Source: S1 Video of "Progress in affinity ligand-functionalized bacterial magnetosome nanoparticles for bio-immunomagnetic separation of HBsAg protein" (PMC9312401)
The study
The authors grow the magnetotactic bacterium Magnetospirillum gryphiswaldense strain MSR-1, extract its magnetosomes (intracellular magnetic iron oxide particles enclosed in a membrane), attach a monoclonal antibody to them, and test them as a magnetic sorbent for purifying recombinant hepatitis B surface antigen from yeast extract.

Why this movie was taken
It is the only supplementary video and shows the source bacteria, not the purification. It is a single light-microscope view of MSR-1 exposed to a magnetic field. No fluorescent marker is described; the yellow, orange and red tones are not explained and should not be read as a reporter. A white arrowhead in a circle at lower right points in different directions in the first and last frames; it probably indicates the field or magnet direction, but the paper does not say so. The round objects are not identified. The logo and contact text are the producer's overlays. Magnification, scale, field strength, frame interval and playback speed are not given, and no clock is printed.

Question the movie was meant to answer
Do the bacteria respond to the magnetic field, and if so, how?

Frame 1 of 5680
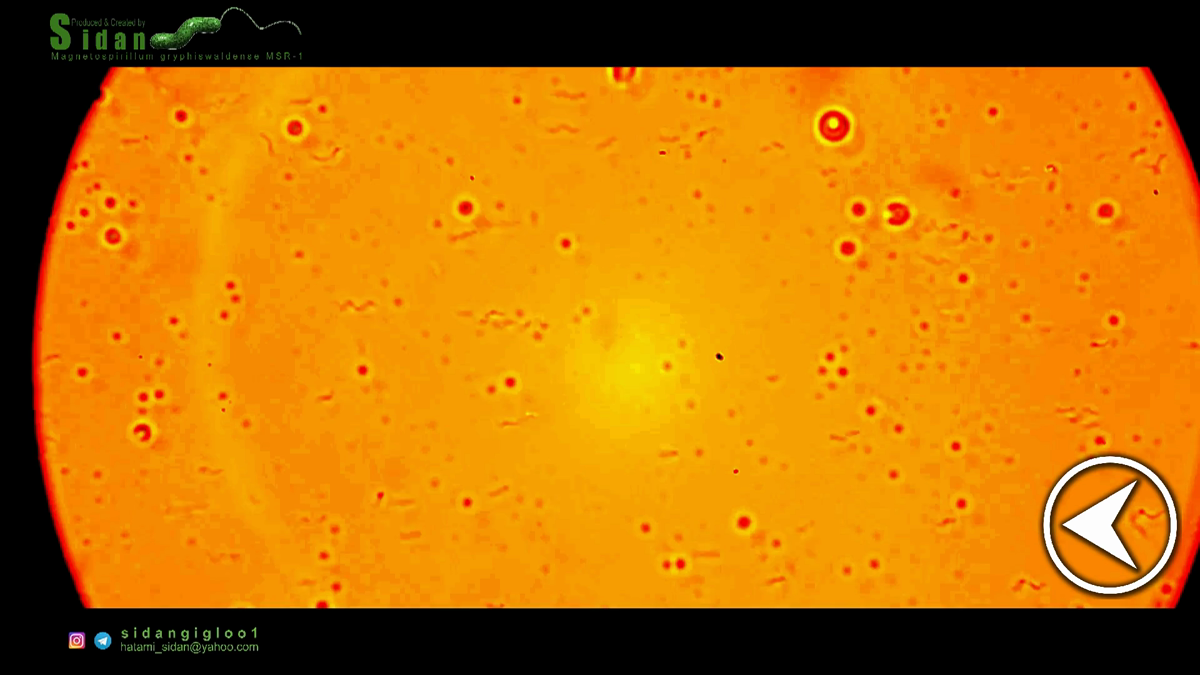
The Magnetospirillum gryphiswaldense cells appear as short, wavy threads, the profile of a spiral body, scattered among round objects of unknown identity. In work on this species, each cell builds membrane-bound magnetite crystals, the magnetosomes, and actin-like MamK filaments and the MamJ protein hold them in a chain along the cell's long axis. Their moments add up, so the chain acts as a compass needle fixed inside the cell: a field exerts torque on the whole body, strong enough to overcome thermal tumbling. Flagella at the poles supply the thrust, while aerotaxis helps choose which way to swim along the field line. The movie asks whether the cells turn when the field turns; torque should rotate them, whereas a uniform field would not tow them.

Most threads already lie with their long axes roughly parallel to one another and to the arrowhead's axis, as expected if the chains are aligned with a field, assuming the arrowhead marks it. A few bent or oblique threads, including those beneath the arrowhead symbol, depart from this and may be stuck, touching or weakly magnetic. One still cannot show swimming or polarity, and flow could also align elongated cells, so reorientation after a field change is the real test.

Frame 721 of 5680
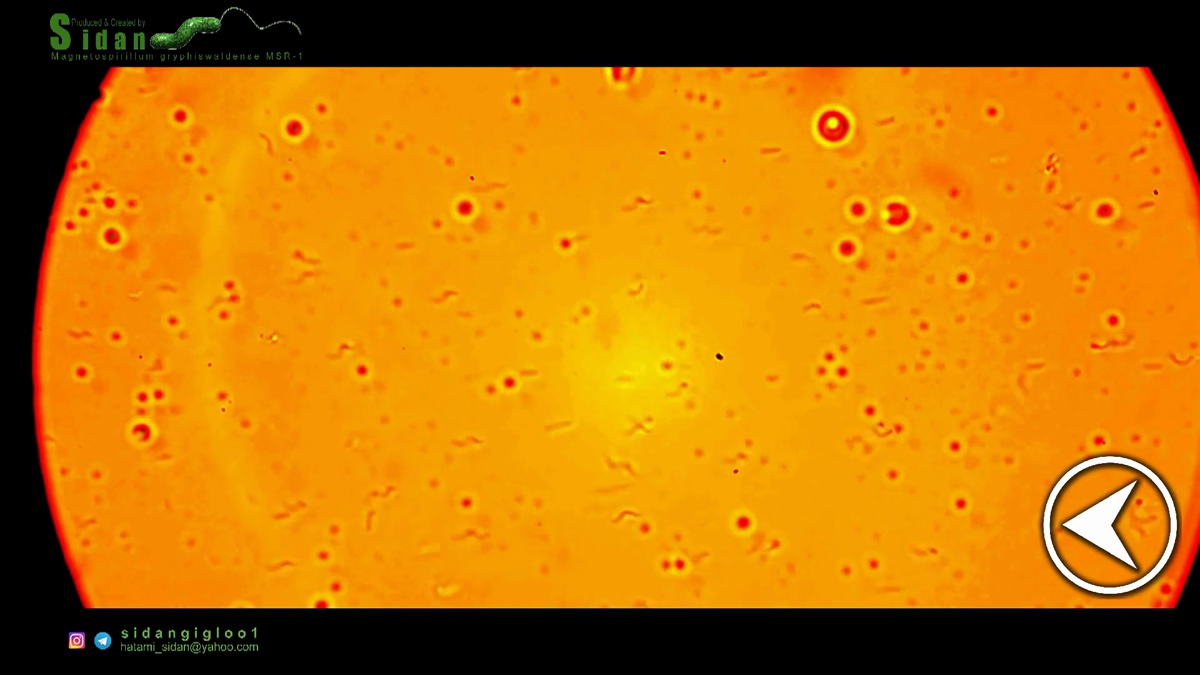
The MSR-1 cells are swimming along their shared axis, and as a population they advance the way the arrowhead points. Individual threads are hard to follow, but displacements of roughly two to three cell lengths in ten frames are clearly more common toward the arrowhead than away from it, with no bias across the axis. The round bodies keep their places and the arrowhead is unchanged, so this is motility under an apparently constant field, not a turning test. A gentle flow could also carry cells one way past bodies stuck to the glass, so the direction needs a field change to be tied to magnetism. In work on this species, cultures can contain both north- and south-seeking cells or be dominated by one kind (PMC13154873); the bias here suggests one polarity prevails.

Most cells stay near the arrowhead's axis, with some oblique. Magnetic torque biases orientation without locking it, so thermal motion or contact with surfaces could tilt cells. Small tangles also come and go, and one persists where a hooked thread was already lodged near the right edge. Such cells are probably adhering or colliding, and attraction between their magnetosome chains might help hold them together.

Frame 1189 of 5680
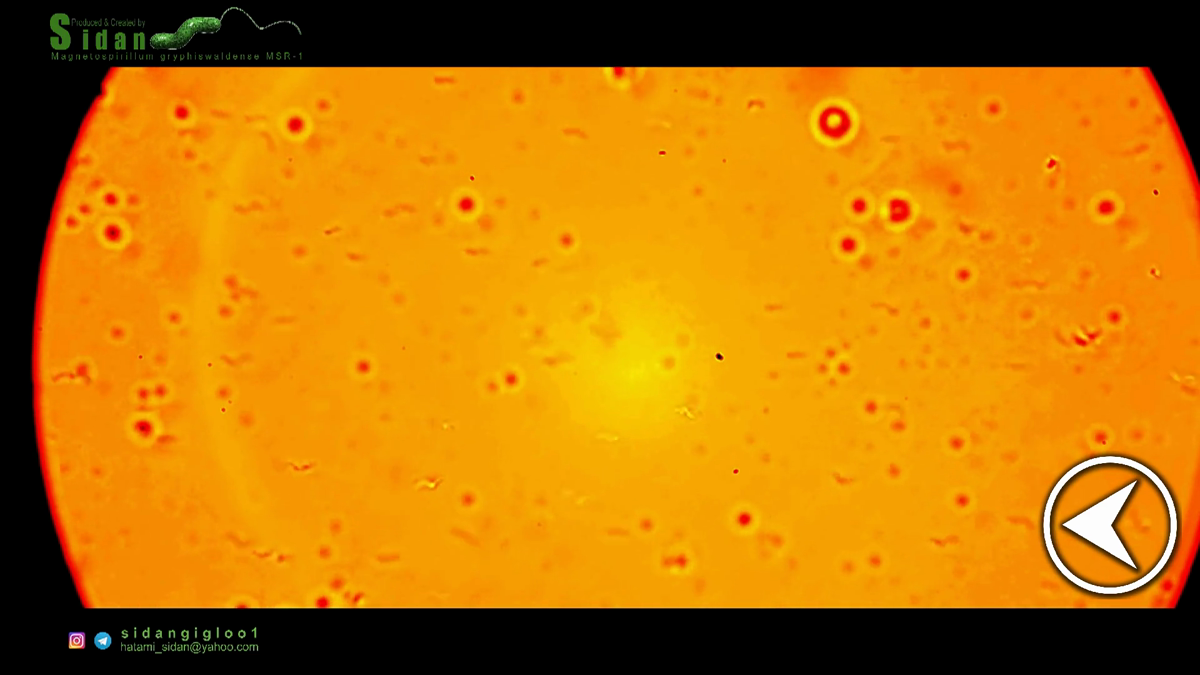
The MSR-1 cells lose their common axis and then recover it, although the arrowhead does not move. Until about frame 1041 the free threads lie along the arrowhead's axis and the population keeps advancing toward its tip. From about 1051 to 1081 the threads point in many directions, some nearly upright, while focus is unchanged and the round bodies stay put. By about 1111 most lie along nearly the same line again, slightly more level than before. The field has probably been turned or moved here before the symbol was updated: as torque changes direction, each magnetosome chain swings its cell, and cells pass through mixed headings before aligning again. After recovery the advance toward the arrowhead is no longer detectable, and in the last few sampled frames displacement favours the opposite way. That would fit a field that has already reversed, though the sample is small. A passing disturbance of the field or flow cannot be excluded.

The hooked thread near the right edge stays in place and gains several neighbours to form a small cluster, and the tangle above it persists. An anchored cell or sticky patch probably catches passing swimmers, and magnetic attraction between chains could help hold them, though simple adhesion would look the same.

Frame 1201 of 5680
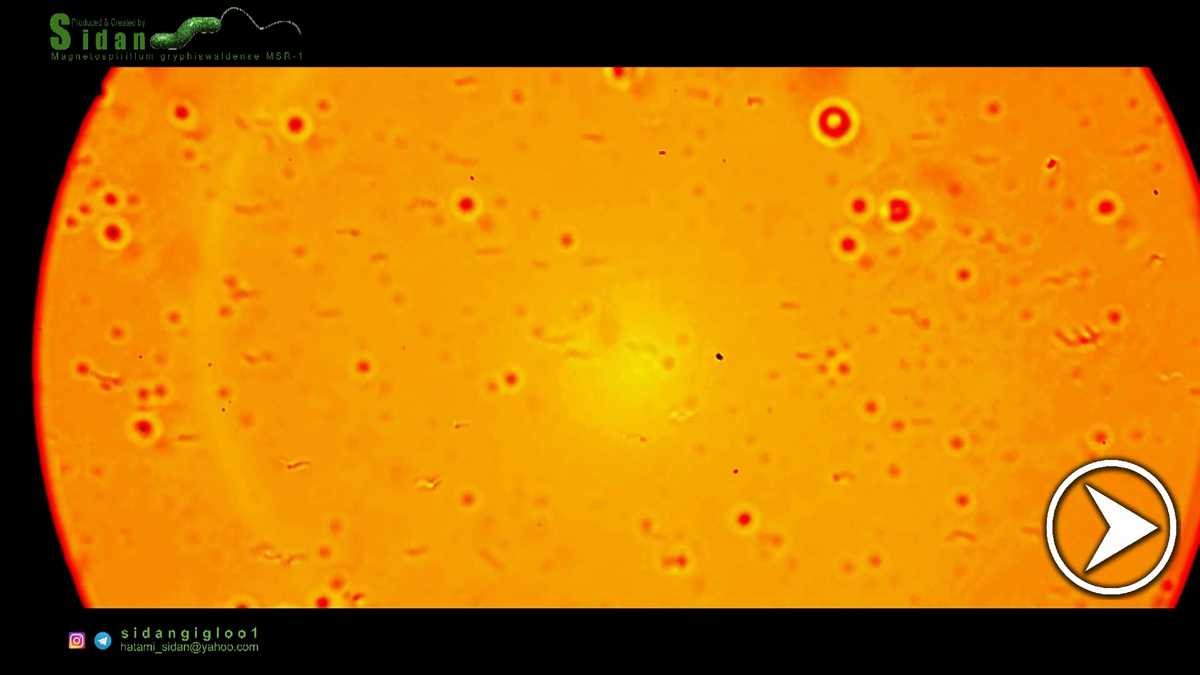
The arrowhead now points the opposite way, but the MSR-1 cells do not visibly turn at this moment: the free threads lie along the same axis before and after. The symbol probably lags the field. The cells had already lost and recovered their axis about a hundred frames earlier, and in the few sampled frames before the symbol flips they were already displaced mainly in the direction it now shows. A reversal leaves the field axis unchanged, so magnetosome chains that flip through 180 degrees end up parallel to their old line. Because torque is nearly zero when a chain points exactly opposite to the field, a cell needs a small tilt from swimming or thermal motion before it swings round. No single cell can be followed through a U-turn here.

The clustered cells near the right edge do rearrange: segments that leaned in opposing directions become a row of roughly parallel oblique ones. If the field turned earlier, flagellar pushing is a likelier cause than a fresh torque, but attached cells may also pivot under it.

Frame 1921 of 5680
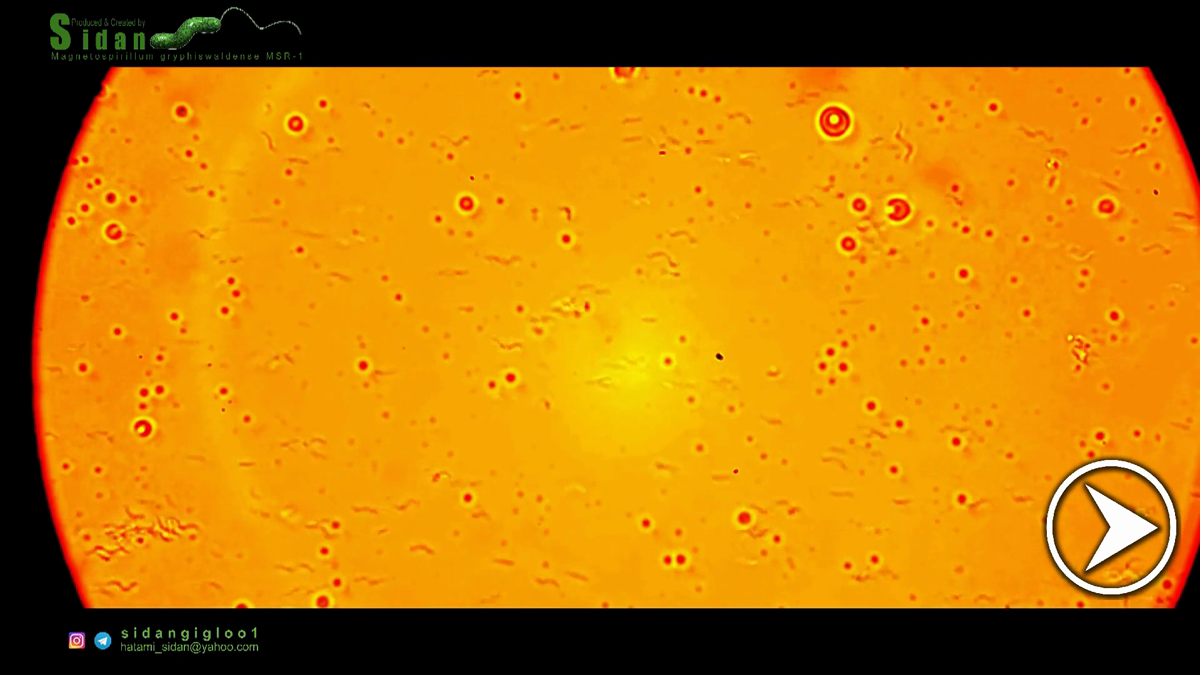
The MSR-1 population now swims in the reversed direction, toward the new arrowhead. Free threads keep nearly the same axis, but displacements along it favour the new sense throughout, again by roughly two to three cell lengths in ten frames, with no bias across it. The cells therefore reversed their heading with the field, as expected if most share one polarity and torque turned their magnetosome chains. A flow would have had to reverse as well, which is less likely. The turn of a single cell was not followed. Many threads and round bodies become sharp together at a focus change midway, which is not recruitment, but thread numbers go on rising after focus steadies, so more cells probably enter the focal layer.

The attached cells behave differently. The cluster near the right edge spreads along the axis, then draws into a compact tangle lying partly across it, without another turn, so flagellar pushing, adhesion and attraction between magnetosome chains probably outweigh torque. Nearby, one thread stays oblique in place, probably stuck to the glass.

Toward the lower left edge, kinked cells gather during the second half into a loose, roughly aligned crowd. They probably collide or snag there, but their routes cannot be traced.

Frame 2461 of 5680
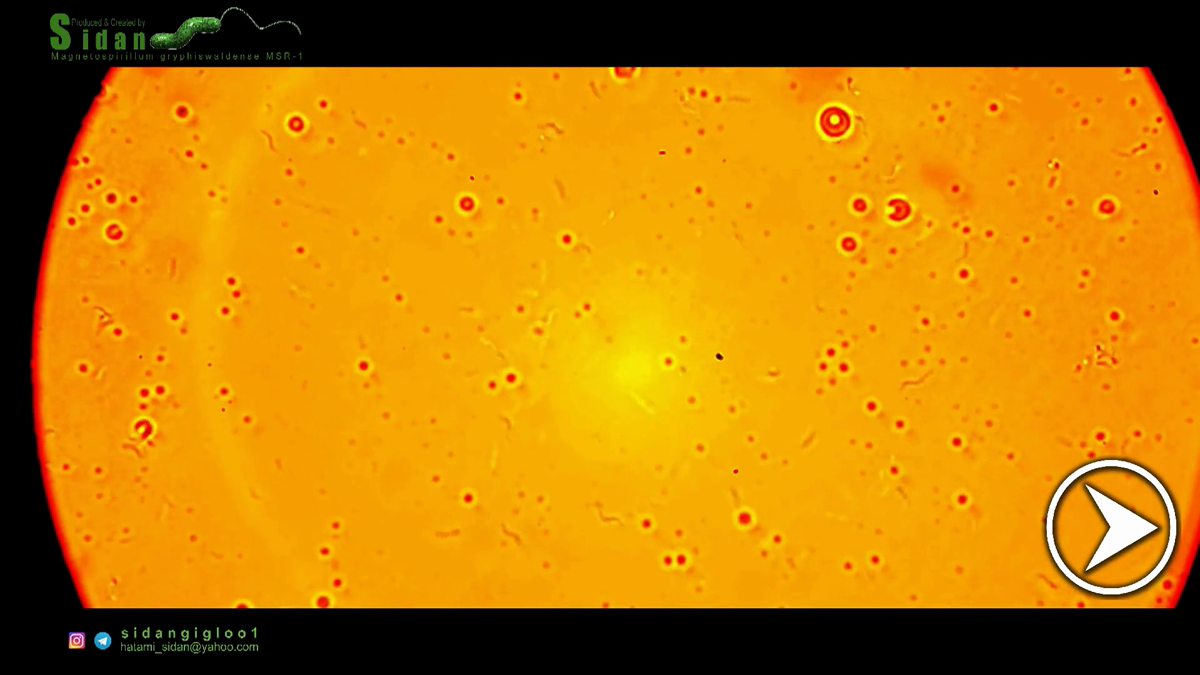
The MSR-1 cells hold their common axis and keep advancing toward the arrowhead for most of this interval, then lose the axis by the end although the arrowhead has not moved. The loss starts as a shared movement: at about frame 2431 the free threads tilt together by 10 degrees or more while still well aligned. By 2441 to 2461 they point in several directions, some steeply across the former axis, and far fewer are visible. The round bodies stay sharp, so defocus alone is an unlikely explanation. The joint tilt suggests that the field has begun to turn before the symbol is updated, with torque on the magnetosome chains carrying the cells round; a weakened field could then let thermal motion and swimming scramble them. Cells tilted out of the focal plane could account for the missing threads, but they may simply have swum away.

The aligned crowd near the lower left edge contracts into a rounded tangle, then loosens and disappears, so its contacts were reversible. Swimming and weak attraction between magnetosome chains could both contribute. A few threads remain beside a large round body, probably attached, and the right-edge tangle shrinks.

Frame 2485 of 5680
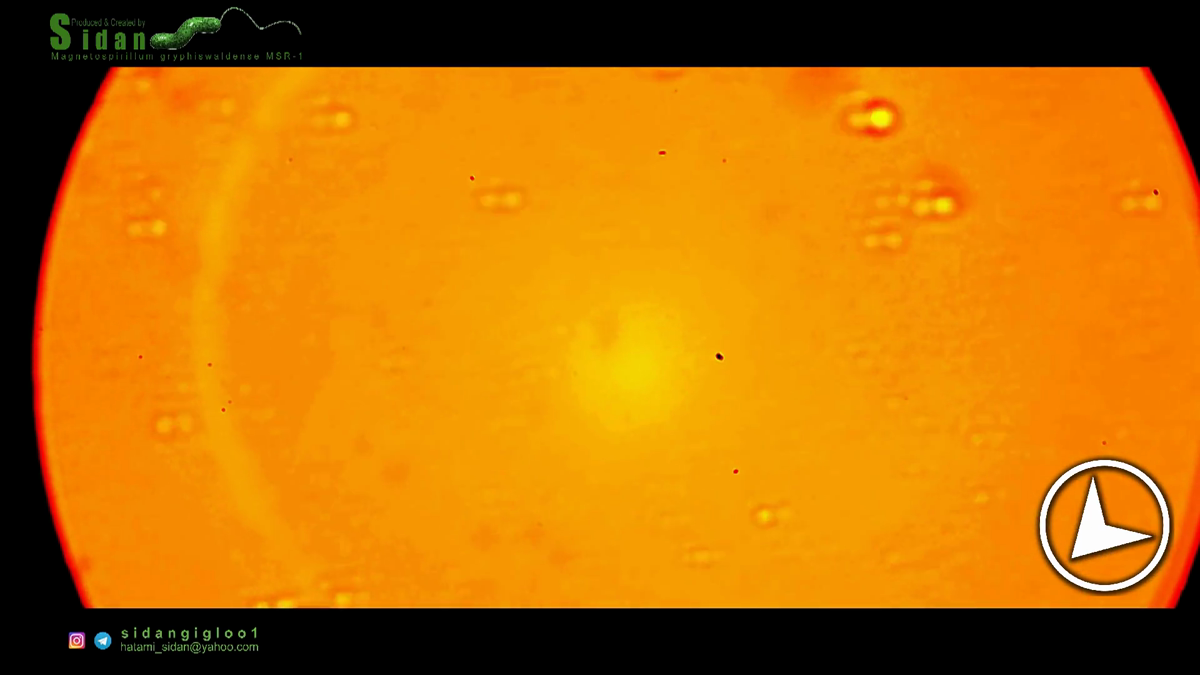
The MSR-1 cells cannot be read at the moment the field probably turns. The round bodies blur along with them and then appear doubled while specks in the optics stay sharp, so the threads have been lost to defocus and sample displacement or clip blending, not to swimming away or losing alignment.

The arrowhead swings to an oblique direction, roughly 135 degrees from its former one, soon after the view blurs. That timing fits my suggestion that the field was already being disturbed when the cells lost their common axis, but does not prove it.

This turn should be a stronger test than the reversal. The field axis itself has moved, so each magnetosome chain still near the old line should feel substantial torque at once and rotate its cell, without needing a chance tilt to start. If torque sets orientation, free cells should line up obliquely once they are resolved again, while firmly attached ones may lag.

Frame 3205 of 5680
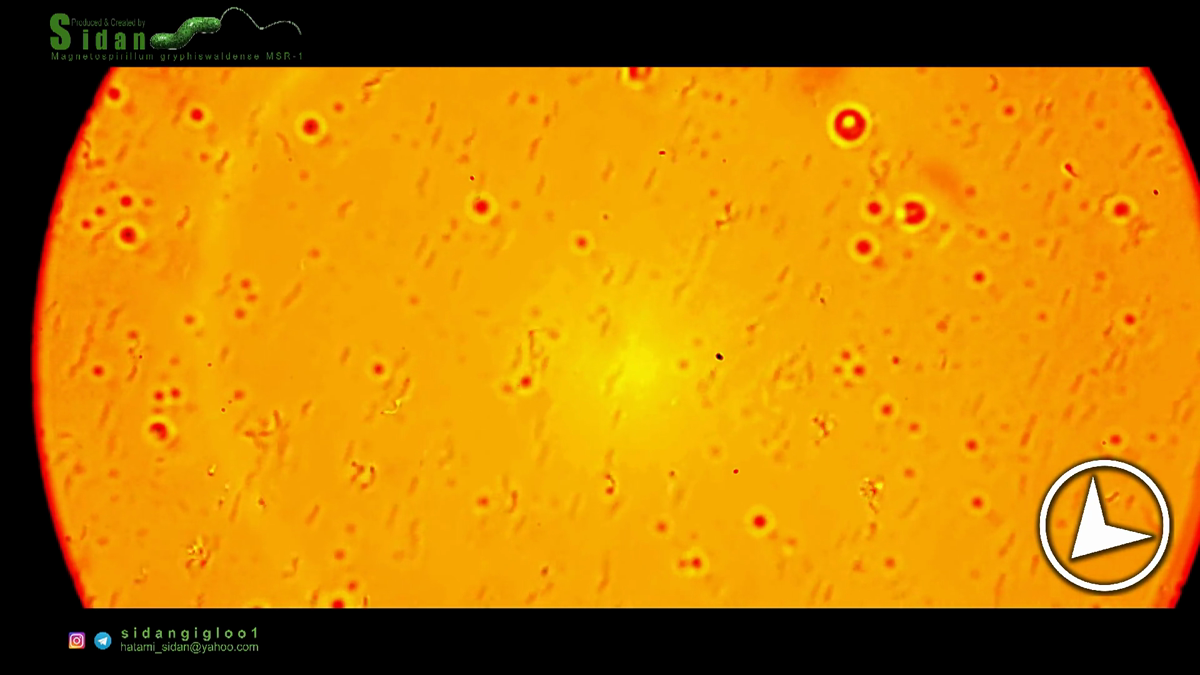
The MSR-1 cells now pass the stronger test: most free threads have adopted a new, steeply oblique axis, about 67 degrees from level, leaning the same way as the arrowhead though nearly 20 degrees more upright. Torque on the magnetosome chains probably rotated them, and the mismatch may mean the symbol marks the field only roughly. The round bodies keep their arrangement, so the sample was not simply rotated. The cells were already steep when they came back into focus and hold that axis afterwards, so the turn itself, and its speed, went unseen.

The population again travels the way the arrowhead points, down along the new axis. Heading has therefore turned with the field, which favours swimming with one dominant polarity over a fixed flow.

Crooked tangles of several cells travel as units. Late in the interval two cross the right half side by side along the axis, each covering about two cell lengths in ten frames, and others descend through the lower left. Their cells are kinked and unevenly oriented, but enough probably push the same way to carry the whole. The long-lived right-edge tangle loosens and is gone by about frame 3141, so even persistent contacts are reversible. A crowd around the upper-left round bodies builds and then clears.

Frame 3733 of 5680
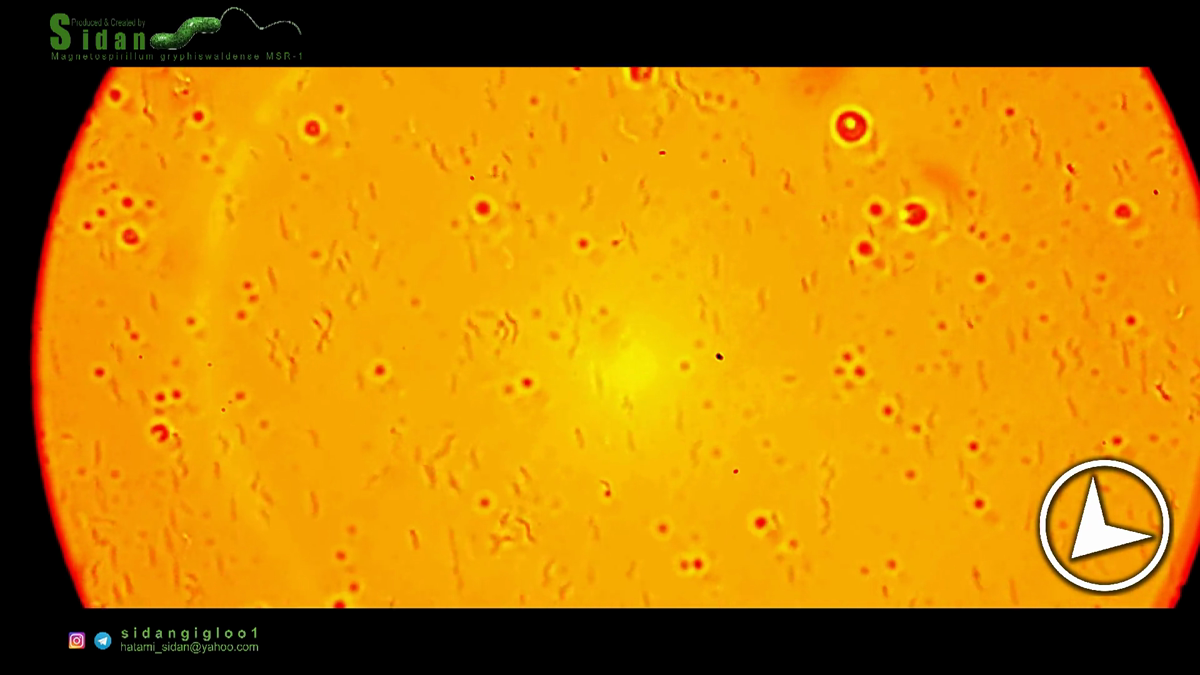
The MSR-1 cells turn as a population late in this interval, without the arrowhead moving. Free threads keep the oblique axis, and go on travelling toward the arrowhead, for most of it; then within about ten frames they swing past upright and finish leaning slightly the other way. The round bodies barely shift, so the specimen was not rotated. The field has probably begun turning before the symbol was updated, and torque on the magnetosome chains has carried the cells with it. A change in flow remains possible but less likely. Most cells still share an axis, unlike in the earlier scrambling, which suggests a field turning or settling in a new direction, not one that has vanished.

The lower tangles leave early by continuing down along the axis and out past the lower edge of the view, still clumped; they do not fall apart in place. By the end, loose groups left of centre contain kinked, unevenly oriented threads; neighbours touching or sticking may hinder their rotation. Many more threads look sharp, but focus changed too, so this does not show recruitment.

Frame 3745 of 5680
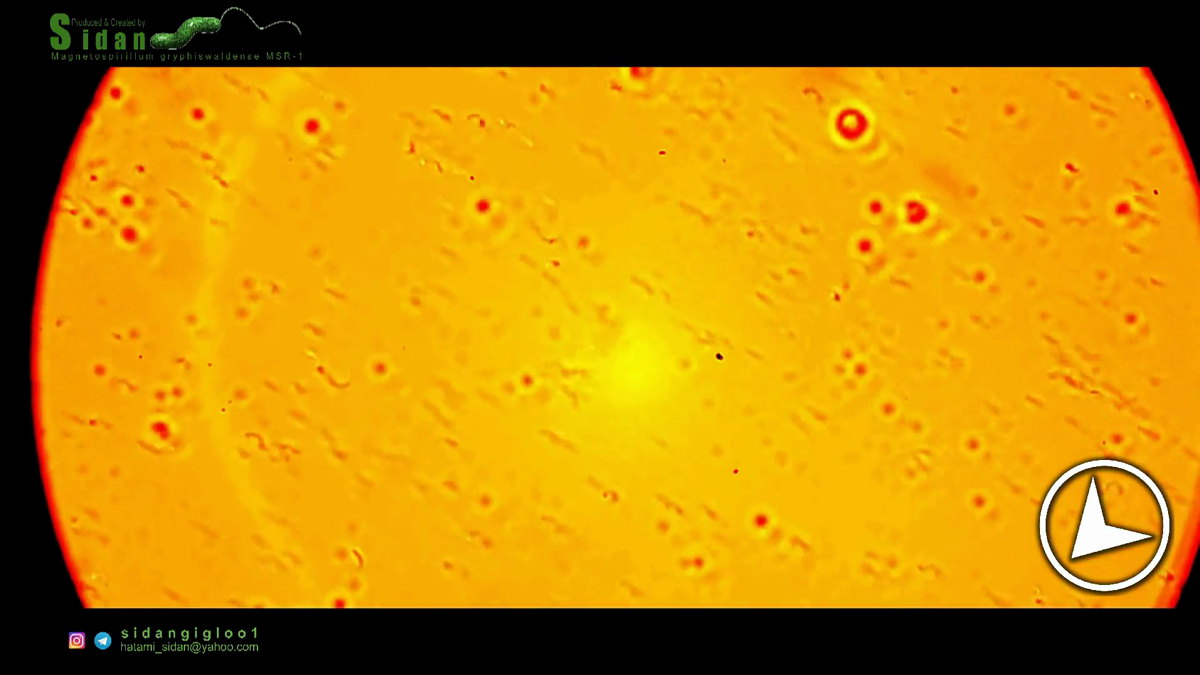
The MSR-1 population keeps turning the same way, so the lean past upright was part of a larger rotation, not a settled direction. Between sampled frames the free threads go from near upright to a diagonal about 33 degrees from level, a further 45 to 50 degrees, and still share one axis. The round bodies keep their arrangement, so the specimen itself did not rotate. Torque on the magnetosome chains is the best explanation: swimming or diffusion would hardly turn so many cells together. The unchanged arrowhead now lies nearly across the cells, so it probably lags behind the real field.

The apparent speed is not a reliable rotation rate. The picture changes abruptly at this step and the field looks brighter, so a stretch of film may have been cut, and threads cannot be matched across the swing. A few curled or hooked threads, some near the lower left edge, do not follow the common axis; they may be stuck, in contact or weakly magnetic.

